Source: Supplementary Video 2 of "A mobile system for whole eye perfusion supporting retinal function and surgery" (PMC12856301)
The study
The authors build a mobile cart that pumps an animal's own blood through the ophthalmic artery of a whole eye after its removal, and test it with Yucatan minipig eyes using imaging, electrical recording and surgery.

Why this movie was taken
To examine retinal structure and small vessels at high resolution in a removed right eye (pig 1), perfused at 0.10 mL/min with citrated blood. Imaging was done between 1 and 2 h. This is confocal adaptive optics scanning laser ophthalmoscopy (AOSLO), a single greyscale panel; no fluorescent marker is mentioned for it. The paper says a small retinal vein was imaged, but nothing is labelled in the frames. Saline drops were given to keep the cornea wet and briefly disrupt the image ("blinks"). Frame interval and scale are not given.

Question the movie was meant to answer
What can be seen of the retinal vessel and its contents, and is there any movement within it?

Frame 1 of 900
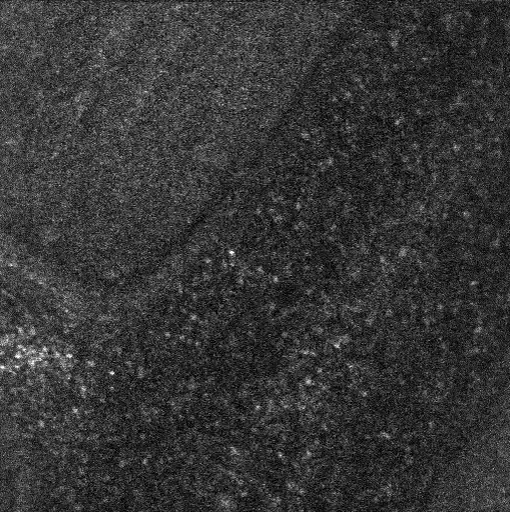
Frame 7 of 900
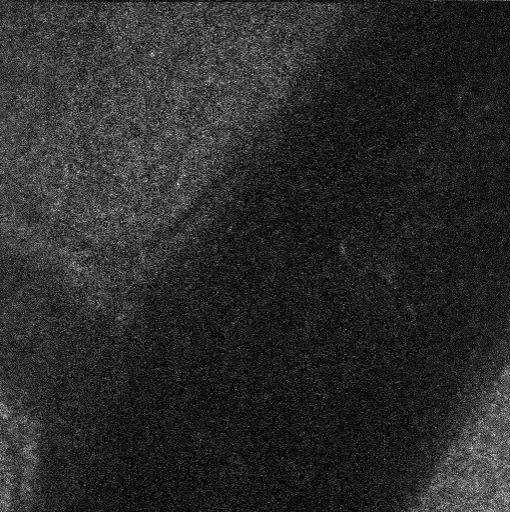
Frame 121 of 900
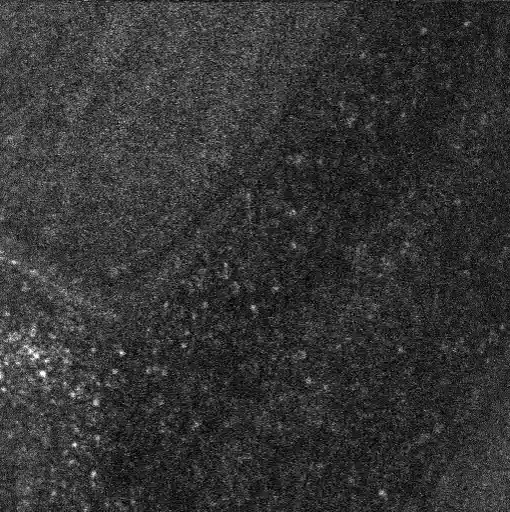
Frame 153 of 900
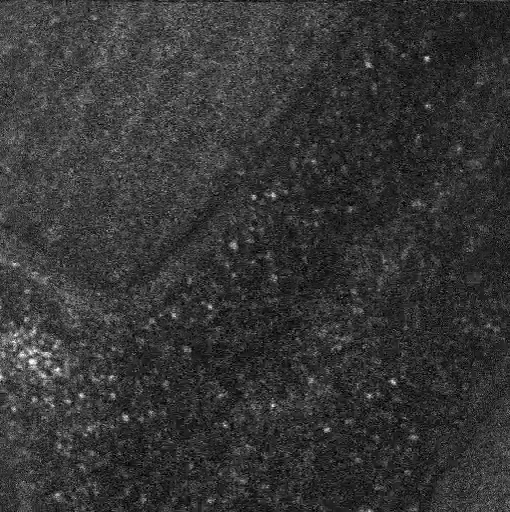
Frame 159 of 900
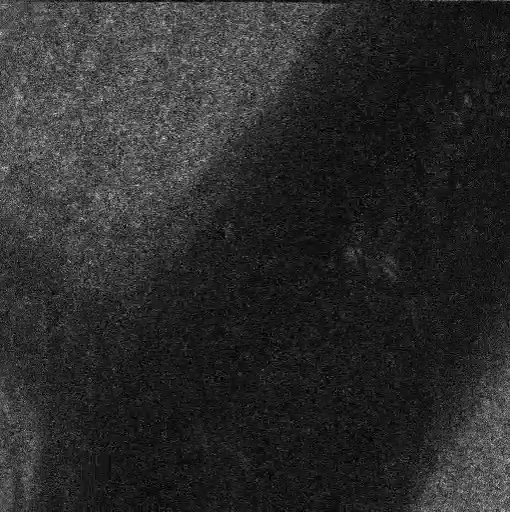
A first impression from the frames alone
Venous blood moves slowly enough to follow single cells, at an unchanged speed throughout. Seen: points in both lumens move together toward the junction, covering about 6% of the vein's width every ten frames in mid-vein. One was followed for 36 frames (403 to 439), and the speed was the same at start and end. Established: in living human eyes, single cells in comparable retinal vessels usually move too fast to follow at ordinary video rates. Inference: retinal venous flow may be far below normal although the eye is perfused, because of the 0.10 mL/min pump rate, diversion of blood to choroid or collaterals, or high resistance. Flow can be present yet too slow for adequate oxygen delivery. A fast, unstated frame rate would remove the anomaly.

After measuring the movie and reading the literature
Blood creeps through a pump-perfused pig eye's vein
In one vein of one removed pig eye kept going with pumped blood, all 201 moving cells tracked travelled the same way at roughly 0.03 to 0.05 millimetres per second (if filmed at normal video rate), over a hundred times slower than in veins of living human eyes.

Stated first: the cause of the slow flow could not be tested. No movie steps the pump rate under AOSLO, there is no control vein from a living pig, and I did not find the frame rate. This is one vein site in one eye.

The motion itself is firm. In the main vein, 70 of 71 windows move downstream; 201 of 207 particle tracks do so, 5 are static and none runs upstream, against no tracks in shuffled frames. Lane medians are 1.3 to 2.1 pixels per frame, slower in the right half and near the wall. Each track keeps its speed from first half to second. Lag proportionality held in 54 of 71 windows; the 17 failures lie mostly on a stripe of static reflections. The tributary was mapped by correlation only, less reliably.

'Unchanged throughout' needs care. The fast lane is steady, but three other lanes are lower in the sixth drop cycle than the first, by 10 to 14% with noise. An apparent speed-up after each saline drop is confined to the near-wall lane; a focus shift is my inference.

Figure 2C gives the scale. The fast lane then moves at 20 to 79 um/s for any rate from 15 to 60 fps; normal human venous speed would need about 8,900 fps, against 25 fps in a comparable instrument. Human veins average 6 to 12 mm/s. A shallow focal plane, scale error or doubled frames would each change the number modestly, not a hundredfold.

A plug-flow estimate gives about 0.1 uL/min for this vein, a thousandth of pump output. That suggests leakage or diversion, and the authors acknowledge leakage, but resistance, aggregation and cooling remain open. Oxygen delivery was not measured.

One other eye agrees, indirectly: at 0.25 mL/min, fluorescein reached disc arteries by about half a minute while one probable vein was still dark at 3:25. Other vessels filled sooner.

The source paper already reports the moving cells, direction and laminar flow, and judges 0.10 mL/min inadequate from detachment (Figure 3) and a flat ERG (Figure 4). What remains new is the number and its rough distance from normal. That is the ordinary expectation for an eye already called under-perfused, useful mainly because cell speed could be a direct readout of retinal perfusion.

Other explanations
1. High true frame rate or slowed playback: <3%; needs thousands of fps. Drops recur every 150-152 frames, 5 s at 30 fps, a plausible drip, but not a proven clock.
2. Temporal aliasing: <2%; 54 of 71 windows are lag-proportional, failures cluster on static reflections, and 201 individual tracks keep constant speed.
3. Shallow focal section underestimates mean flow: about 50% to some degree; unmeasured. Moving cells span nearly the whole lumen width, and the near-wall drop-locked change suggests focus shifts. It would not plausibly supply a factor above 100.
4. Scale-bar error in a pig eye: possible, perhaps 1.5-fold; immaterial.
5. High vascular resistance, red cell aggregation, cooling or venous outlet pressure, rather than leakage/diversion or low pump rate: about 30% as main cause, not separable. Arterial pressure 36 +/- 4 mmHg.
6. Eye or scanner drift: excluded; tissue and static spots stay put while lanes differ in speed.
7. Normal for pigs: very unlikely (<3%), but no pig in vivo venous velocity was found to compare.

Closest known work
PMC12856301 (source, opened): nearest. Same movie; cell motion, direction, laminar flow and inadequacy of 0.10 mL/min already stated. Left as new: only the measured speed, its rough comparison with normal, and the estimate of flow share.
PMC7356189 (opened at passages): human veins, 11.7 mm/s, 116 um, 8.6 uL/min; occluded 9.6 mm/s. Same quantity, in vivo.
PMC6934793 (opened at passages): labelled red cells in 46 um human veins, 6.05 mm/s at 24.6 fps.
PMC6723736 (opened at passages): AOSLO velocities in human vessels, control means 5.6-22 mm/s by calibre.
PMC7556865 (opened at passages): label-free AOSLO of mouse blood cells, 15 kHz/25 fps.
No single-cell retinal speed in an ex vivo perfused large eye was found in searches 17, 31, 32, 37. Older isolated-eye papers cited by the source were not checked.

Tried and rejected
Raw cross-correlation without static removal locks to near zero in the middle and right of the vein. After removal, 17 of 71 windows still fail lag proportionality, mostly on the reflective stripe, though 21 single tracks there run at median 2.01 px/frame. Duplicated frames: period-3 difference pattern, but displacement differs only about 10% between phases with no zero steps, probably compression; uniform frame doubling at the 2-frame sampling cannot be excluded and would only halve the speed. Drop-locked speed-up rejected as whole-vessel change. An 11.4-frame oscillation did not recur among leading peaks of four other lumen groups and a similar 11.7 period appeared in tissue, so no pump pulsation is claimed; weak pulsation is not excluded. Rui et al. frame rate not found.

